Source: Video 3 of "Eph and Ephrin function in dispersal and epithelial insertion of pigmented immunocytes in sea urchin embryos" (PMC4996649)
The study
The authors film and stain embryos of the purple sea urchin, Strongylocentrotus purpuratus, and alter the receptor Sp-Eph and its ligand Sp-Efn, to test what this signalling does in pigmented immunocytes. These cells arise in the vegetal plate of the embryo and carry reddish pigment granules.

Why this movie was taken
It is part of the basic description of living immunocytes at the ectoderm, the outer epithelium of the embryo. No perturbation is mentioned for this movie. Two panels are stacked and appear to show the same field: transmitted light above (probably DIC) and fluorescence below. The fluorescent marker is not stated for this movie; the paper uses membrane-targeted GFP and Lifeact-GFP (binds actin) in other live imaging, and which one is used here is unsure. Live imaging was on a confocal microscope at about 16°C. The sequence lasts 30 min over 90 frames, so about 20 s per frame if evenly spaced. No clock or scale bar is visible; embryo age is not given.

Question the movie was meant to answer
How do the position and shape of a pigmented immunocyte relative to the ectoderm change, if at all, over time?

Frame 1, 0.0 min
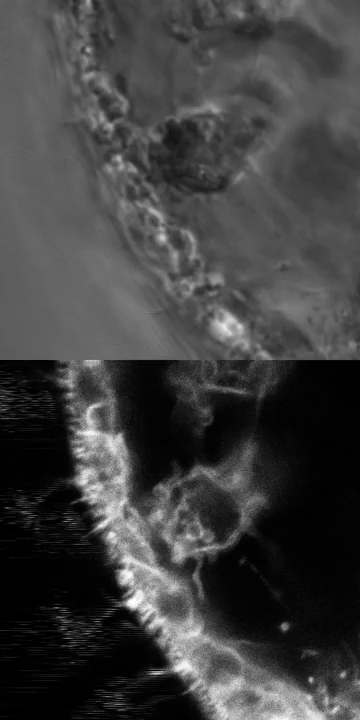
The ectoderm is a single-layered epithelium separating the outside world from the fluid-filled blastocoel. Its apical side carries a dense fringe of microvilli, probably anchored in the hyaline layer, and its smoother basal side faces the cavity. Broken streaks beyond the fringe are probably beating cilia caught line by line during scanning. Labelled cilia, along with outlined cell borders and granules, favour membrane-targeted GFP over Lifeact, though this remains a guess.

Pigmented immunocytes are mesenchymal cells. In sea urchins they leave the vegetal plate, migrate and settle against the ectoderm, where they patrol as immune cells [PMC5660111]. Sp-Eph and Sp-Efn are the signals the study tests, but this apparently unperturbed movie asks how such a cell behaves at the epithelium.

At the start, the immunocyte lies in the blastocoel against or just beneath the basal ectoderm, not within it. It is rounded and packed on its ectoderm-facing side with dark granules, whose membranes probably form the fluorescent meshwork; the large unlabelled region is probably its nucleus. A thin filopodium-like process runs alongside the neighbouring ectoderm cells, perhaps probing their basal surface. Deeper in the blastocoel, another large mesenchymal cell full of membrane-bound compartments sends thin processes toward the immunocyte, so the broad, blurred protrusions on that side may belong partly to a neighbour. Whether the immunocyte is arriving, leaving or staying cannot be judged from one frame.

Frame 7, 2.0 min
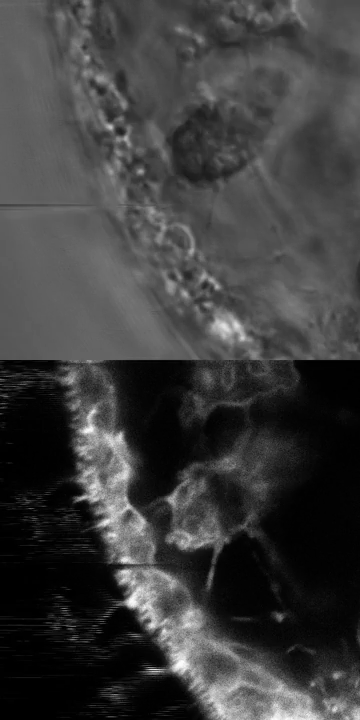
The immunocyte first presses against the basal ectoderm, then largely lets go, so this contact is not a stable attachment. By about 0.7-1.0 min its granule-rich side spreads onto the epithelium. From 1.3 min that side draws back, leaving thin strands at 1.7 min and mainly one tether at 2.0 min, while the whole pigmented body shifts away into the cavity. The tether meets a pointed corner of an ectoderm cell, which suggests adhesion under tension while the cell body retracts, probably by actomyosin contraction. The ectoderm's cell outlines also change, so a small focal shift may exaggerate the gap.

As contact is lost, the pigmented part becomes rounder and more compact. The broad lobe on its blastocoel side is paler, partly rounded and blurred, and processes from the deeper mesenchymal cell meet it, so it is probably at least partly another cell lying out of focus. Small rounded bulges come and go at the immunocyte's edge within 20-40 s; they could be blebs or granules pushing out the membrane. The filopodium-like process lengthens and straightens, appears to reach the ectoderm near 1.0 min, and persists after the body withdraws, consistent with continued probing. Two minutes cannot distinguish departure from repeated sampling.

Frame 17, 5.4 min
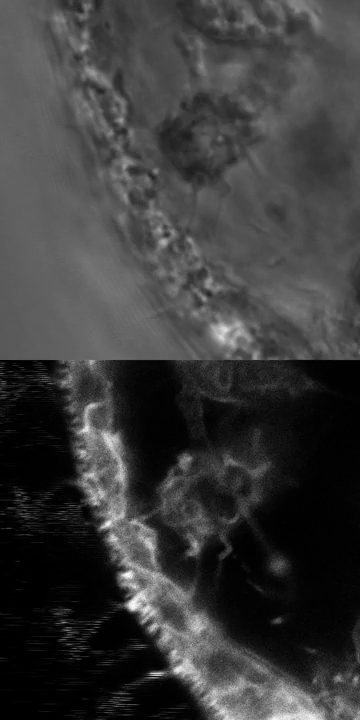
The immunocyte retreats to its greatest distance from the ectoderm, then begins to return while still probing, which favours repeated sampling over departure. The tether no longer spans the gap at 2.7 min, and the pigmented body is farthest into the cavity at about 3.0 min, but a fine process already points back across the gap. By 4.4-4.7 min the cell body tapers toward the epithelium, and at 5.4 min a thin strand again appears to reach an ectoderm cell border. This fits filopodial extension and renewed adhesion, though a process leaving the focal plane could mimic a break.

Beneath the cell, the older filopodium bends repeatedly, then is short and kinked at 5.4 min, as if retracting or losing tension. A neighbouring projection appears by 3.7 min, and a faint strand from it now runs to the ectoderm.

The cell body loses its compact outline. Its blastocoel side becomes ruffled and spiky, and its granules spread around a paler centre, probably the nucleus, as actin-driven protrusion and cortical remodelling could produce. On that side a process from the deeper mesenchymal cell clearly reaches the immunocyte's edge by 4.7-5.1 min. A rounded swelling on another slender process slides in from the cavity between 4.0 and 5.4 min, through inward transport or retraction.

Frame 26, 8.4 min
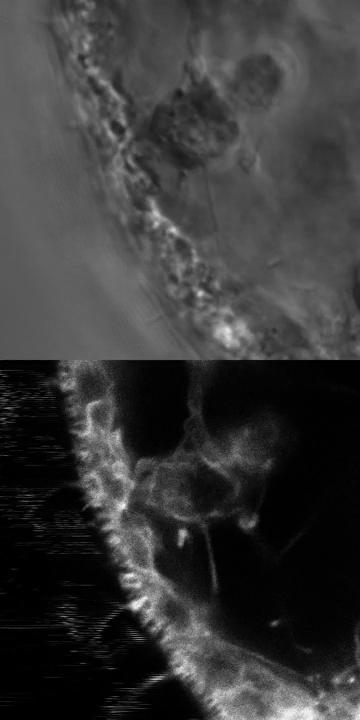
The immunocyte turns its thin tether back into a broad contact, which strengthens the case for repeated sampling over departure. The strand still bridges the gap at 6.1 min, then a blunt lobe advances along the same path at 6.4-6.7 min. By 7.4 min the cell margin meets the ectoderm, and it remains there at 8.4 min. The pigmented body follows it toward the epithelium, so the cell itself moves in. Actin-driven protrusion, perhaps with traction on the adhered tether, probably does this. The blastocoel-side ruffles subside and the outline smooths, consistent with cortical reorganisation as the cell re-attaches.

Probing continues beneath it: one filopodium lengthens until about 8.1 min, then straightens. Its neighbour shrinks to an isolated fragment, broken or partly out of plane.

The ring-like swelling on a blastocoel-side process reaches the cell's edge by 6.4-6.7 min, slides outward again by 7.8 min and is nearer once more at 8.4 min. This back-and-forth argues against simple retraction and fits a membrane-bound compartment or cytoplasmic bulge shuttling along the process; its hollow outline favours a membrane label. The rounded, granular body alongside comes into clear focus from 7.1-7.4 min. It lay where the blurred lobe had been, so it is probably a second cell.

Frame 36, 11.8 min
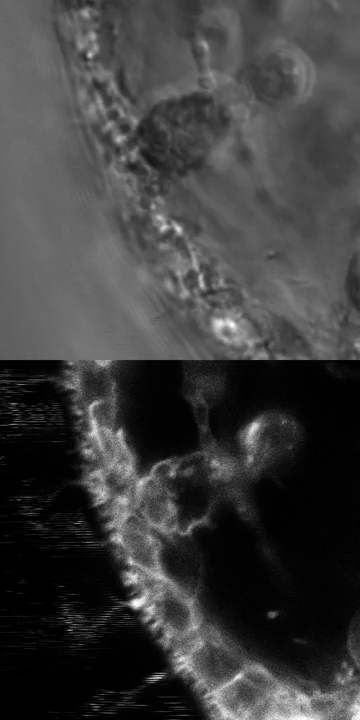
The immunocyte keeps its hold on the ectoderm while repeatedly reshaping the contact. At 9.1-9.4 min its granule-rich side spreads broadly along the basal epithelium; from 10.1 min the lower part of that contact withdraws, leaving a narrower attachment that persists at 11.8 min. Repeated sampling now includes a longer bout of adhesion, but the cell does not visibly enter the epithelium.

As the body rounds up, its margin beside the contact fills with a row of hollow, rounded compartments from 9.8 min. They bulge outward most clearly at 10.8-11.1 min, then lie under a smoother edge but are still visible at 11.8 min. Lasting about two minutes, they could be slow blebs driven by cortical contraction, or membrane-bound granules or vacuoles pressed against the cortex, which their survival under the smooth edge favours.

The long filopodium kinks at 9.4 min, then thins to a faint strand that still meets the neighbouring ectoderm at 11.8 min, so it has dimmed rather than fully withdrawn. On the blastocoel side, the swelling on the slender process slides out by 9.1 min, back by 9.4 min and then blurs. Ring-like beads also sit on the process from the deeper mesenchymal cell. The neighbouring body sharpens into a rounded, granular form with a labelled rim, favouring a second mesenchymal cell over a lobe; whether the processes between them join or merely overlap is unclear.

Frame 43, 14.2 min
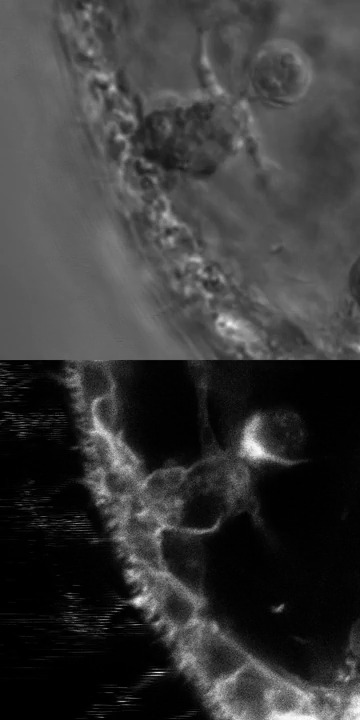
The immunocyte consolidates its hold on the ectoderm and draws its margin taut. Its scalloped lower margin smooths by 12.1 min. From 13.5 min this margin runs nearly straight to a sharp corner on the basal ectoderm, the form expected of a membrane under tension from an anchored adhesion, probably with cortical actomyosin pulling on it. The pigmented body does not extend farther into the cavity: its far end edges toward the epithelium while its granular end meets the ectoderm so closely that the boundary is hard to trace. This is the firmest contact so far, but close apposition or overlap could explain it without insertion.

Attachment does not stop probing. A faint strand still rises from the neighbouring ectoderm toward the cell's lower margin, probably the same thinned filopodium, though it could be a fine process sent out by an ectoderm cell. The blastocoel-side process thickens and straightens by 12.8 min, carries a bulbous tip at 13.1-13.8 min, then fades. The second cell's label concentrates in a crescent facing the immunocyte, and by 14.2 min a thin process extends from it. This suggests membrane folding or cytoplasmic polarisation, though focus may contribute; signalling between the two cells is unproven.

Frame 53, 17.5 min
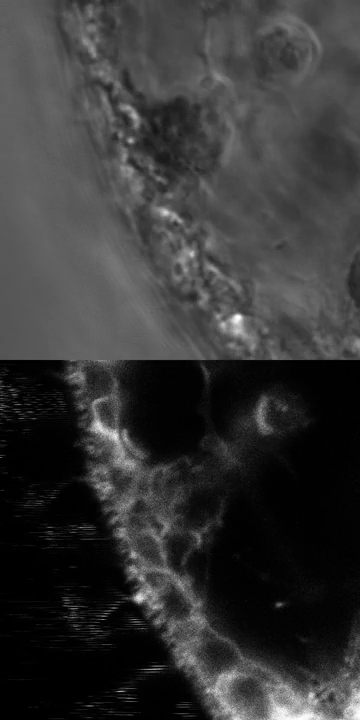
The immunocyte swaps its taut, anchored margin for a broader, more exploratory hold and begins to flatten against the ectoderm. The straight lower edge bows into a curve by 14.8 min and then softens, as expected if cortical tension falls. By 15.8 min the granule-rich side has spread along the basal epithelium; by 17.2 min the pigmented body is longer along the ectoderm than it is deep, and its far end has drawn in.

From 16.5 min the lower margin sends short, finger-like projections toward the neighbouring ectoderm cells, leaving small gaps between them. One still reaches down from a jagged edge at 17.5 min. Local actin-driven protrusion probably makes these, although strands left by a partly retreating margin could look similar. The faint strand between lower margin and ectoderm also persists. A line still separates the immunocyte from outlined ectoderm cells at 16.2-17.2 min, then blurs at 17.5 min; the whole tissue's label is fading too, so the blurring is not evidence of insertion.

On the blastocoel side, a rounded swelling appears at the process base at 16.5 min and is smaller by 17.5 min, perhaps a transient bleb. The second cell's labelled crescent dims and narrows, through membrane redistribution or a focal change.

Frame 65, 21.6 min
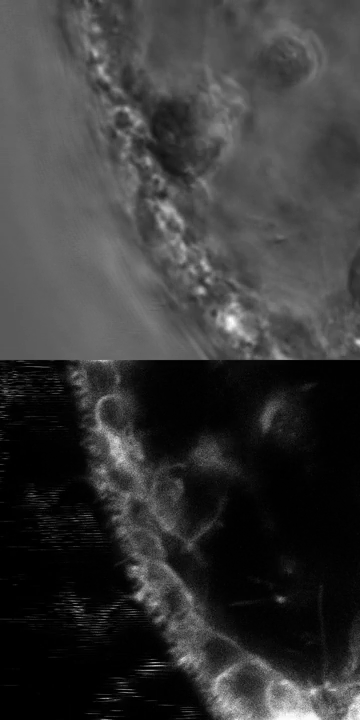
The immunocyte trades exploratory fingers for a compact, wedge-shaped hold on the ectoderm. One finger lengthens along the basal epithelium and appears to touch it from 18.2 to about 18.9 min, then this connection is lost. By 20.2 min the lower margin converges on a pointed foot, which shortens to a sharp corner with small stubs by 21.6 min. Failed adhesion followed by actomyosin retraction would explain this sequence. The cell's own margin can be traced beside the ectoderm cells, so it lies against them rather than among them in this plane.

The pigmented body stays flattened, about half again as long along the epithelium as it is deep, with its dark granules massed on the ectoderm side. A paler, ruffled region builds on its blastocoel side by 20.9-21.6 min. It coincides with a diffuse labelled patch lying outside the immunocyte's traced margin, so it is probably part of the overlapping mesenchymal cell more than displaced cytoplasm. From that side, a bulb-tipped process reaches into the cavity at 18.9 min and soon fades. Diffuse label bridges the second cell at 18.9-19.6 min, then separates, suggesting at most brief contact or overlap. Farther along the epithelium, a straight filopodium-like process rises into the blastocoel from 20.2 min; it may come from an ectoderm cell.

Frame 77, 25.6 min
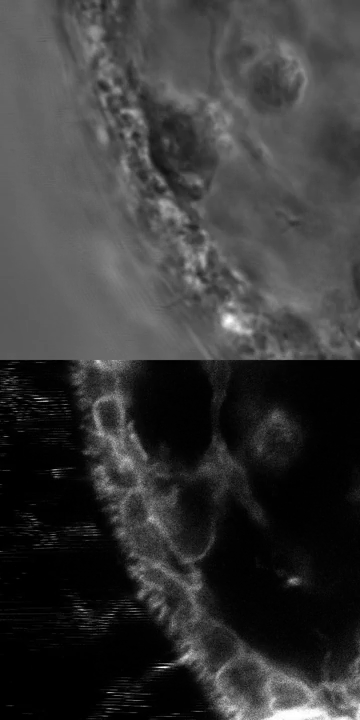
The immunocyte turns its compact foot into a longer hold along the basal ectoderm. The foot sends out a finger by 22.2-22.9 min, then tapers, and at 24.9 min its tip appears to meet a projecting corner of an ectoderm cell, which could reflect adhesion under traction or a protrusion by the ectoderm cell itself. By 25.6 min the lower end has filled out into a smooth curve and the pigmented body has lengthened to about twice as long along the epithelium as it is deep, as if cortex and cytoplasm followed the probe. Its margin can still be traced beside the ectoderm cells, so insertion is not evident.

On the blastocoel side, the diffuse patch resolves into a branched hub outside the immunocyte's curved edge. One arm runs toward the deeper mesenchymal cell, another into the cavity, by 22.9 min and more clearly at 24.9-25.6 min, and a band reaches across the immunocyte to the ectoderm by 23.6 min. This form fits an overlapping, process-bearing mesenchymal cell that touches both the immunocyte and the epithelium. Swellings sit on the arms, one near the hub around 23.6-24.3 min.

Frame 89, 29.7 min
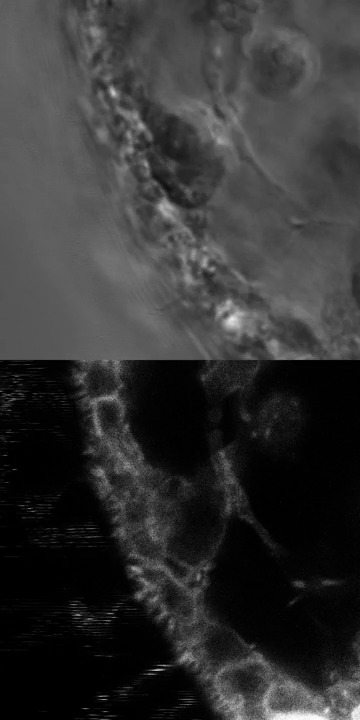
The immunocyte ends this interval still attached to the basal ectoderm, having rebuilt its lower contact once more. Its smooth end narrows to a point at 27.0-27.6 min and meets an ectoderm cell through a short strand by 28.3 min. Small rounded membrane profiles then sit at the junction as the gap closes, consistent with adhesion under tension followed by local protrusion. The pigmented body stays flattened, about twice as long along the epithelium as it is deep. Since its farthest retreat at about 3.0 min, its centre has come about one ectoderm thickness closer to the outside and its far edge has drawn in by about 40%. That is a sustained settling onto the basal surface, but outlined ectoderm cells still underlie it, so full insertion is not shown.

On the blastocoel side, a swelling near the hub at 26.6 min spreads outward along the arm by 27.3 min; a ring-like swelling then moves back from 28.0 to 29.3 min, and the arm is straight and thin by 29.7 min. Two-way movement suggests contents or membrane shuttling in the process. The deeper mesenchymal cell body returns to view from 27.6 min, and two processes link it to the hub, one carrying a bead. This fits the syncytial network of filopodial blastocoelar cells known in sea urchin larvae [PMC5660111]. The second cell's crescent returns at 26.6 min and fades again, so focus probably contributes.

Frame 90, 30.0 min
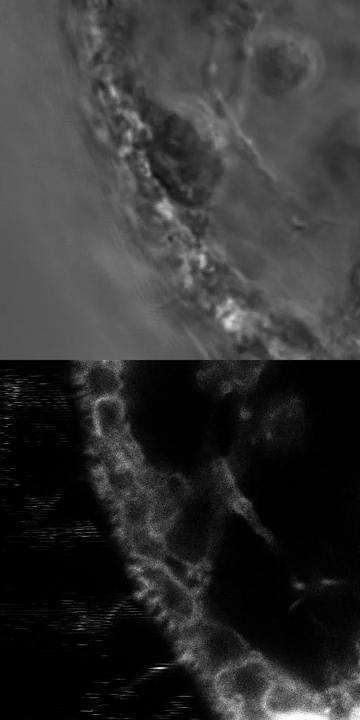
The immunocyte keeps its lower attachment to the basal ectoderm in this last 20 s, with rounded membrane profiles still at the junction. Its pigmented body barely moves, so the movie ends on a cell that is holding on, with no visible insertion.

The faster change is in the overlapping process on the blastocoel side. The broad hub narrows to a strand, and a ring-like swelling now sits where the arm leaves it, with the arm thicker beyond. Cytoplasm or a membrane-bound vesicle may be passing between hub and arm, or the process may be shortening and bunching its membrane. Two frames do not give a direction, but a swelling here so soon after the arm thinned shows that this thinning was not a lasting tightening.

The immunocyte's blastocoel-side margin and the beaded process above the hub both dim, so a small focal shift probably accounts for part of the hub's narrowing.

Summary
The ectoderm separates the outside from the blastocoel, and the pigmented immunocyte works along its basal side as a motile mesenchymal cell. It presses on the epithelium at 0.7-1.0 min, withdraws to a thin tether by 2.0 min and is farthest away at about 3.0 min. A fine process reaches back, and by 7.4-8.4 min a broad contact returns. From then on the cell stays attached while remodelling its hold: it spreads at 9.1-9.4 min, draws a taut, anchored margin at 13.5-14.2 min, sends out fingers at 16.5-18.9 min, and narrows to a pointed foot by 20.2 min. Meanwhile its pigmented body flattens steadily onto the ectoderm, and from 24.9 min it lengthens further along it, remaining so at 30.0 min. Actin-driven protrusion, adhesion and actomyosin contraction probably drive this, though none was measured. Apparently separate mesenchymal cells are present throughout: a deeper cell sends processes to a hub overlapping the immunocyte, and a rounded granular cell lies beside it.

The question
The movie answers partly. Position changes in two phases: the immunocyte retreats (3.0 min), then returns, so that its pigmented centre ends more than one ectoderm thickness closer to the outside than at its farthest. Its shifts along the epithelium are smaller, under one ectoderm thickness each way. Shape changes strongly, from rounded or slightly deeper than long (to about 14 min), to 1.4 times as long along the ectoderm as deep (17 min), to about twice as long (25-30 min). Full insertion is not seen, because outlined ectoderm cells still lie between it and the apical surface. The cell's margin is traceable at 20.2-25.6 min but indistinct at 17.5 and 30.0 min, so shallow embedding between ectoderm cells cannot be excluded. One focal plane and one cell cannot settle this or show how typical the behaviour is.

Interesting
1. Tethers and the taut margin meet corners or borders of ectoderm cells (2.0, 5.4, 14.2, 24.9 min). Borders may be preferred adhesion sites or possible entry points. Confidence is moderate for the contacts, low for preference. Three-dimensional imaging with junction and basal lamina markers could map them, and laser-cutting a tether would test for tension.

2. Ring-like swellings on blastocoel-side processes move both ways: inward from 4.0 to 6.7 min, out by 7.8 min, out and back at 9.1-9.4 min, and out then back between 26.6 and 29.3 min. They could be vesicles or cytoplasm shuttling along the process, or membrane bunched as it shortens and lengthens. Confidence is moderate for movement, low for mechanism, since focus varies. Faster volumetric imaging with membrane and cytoplasmic labels would distinguish these, and mosaic labelling would show which cell owns each process.

3. A hub of mesenchymal processes links a deeper cell, the blastocoel-side face of the immunocyte and, by 23.6 min, the ectoderm. Filopodial blastocoelar cells form a syncytial network in sea urchin larvae [PMC5660111], so the immunocyte may settle in contact with one. Confidence is moderate for a separate process-bearing cell, low for its type or for true contact. Z-stacks with lineage markers would test this.

4. The rounded cell concentrates label in a crescent facing the immunocyte (14.2 min), suggesting polarity or contact-induced membrane folding. Confidence is low because focus changes its brightness. Full z-stacks would test whether crescents consistently face neighbouring cells.

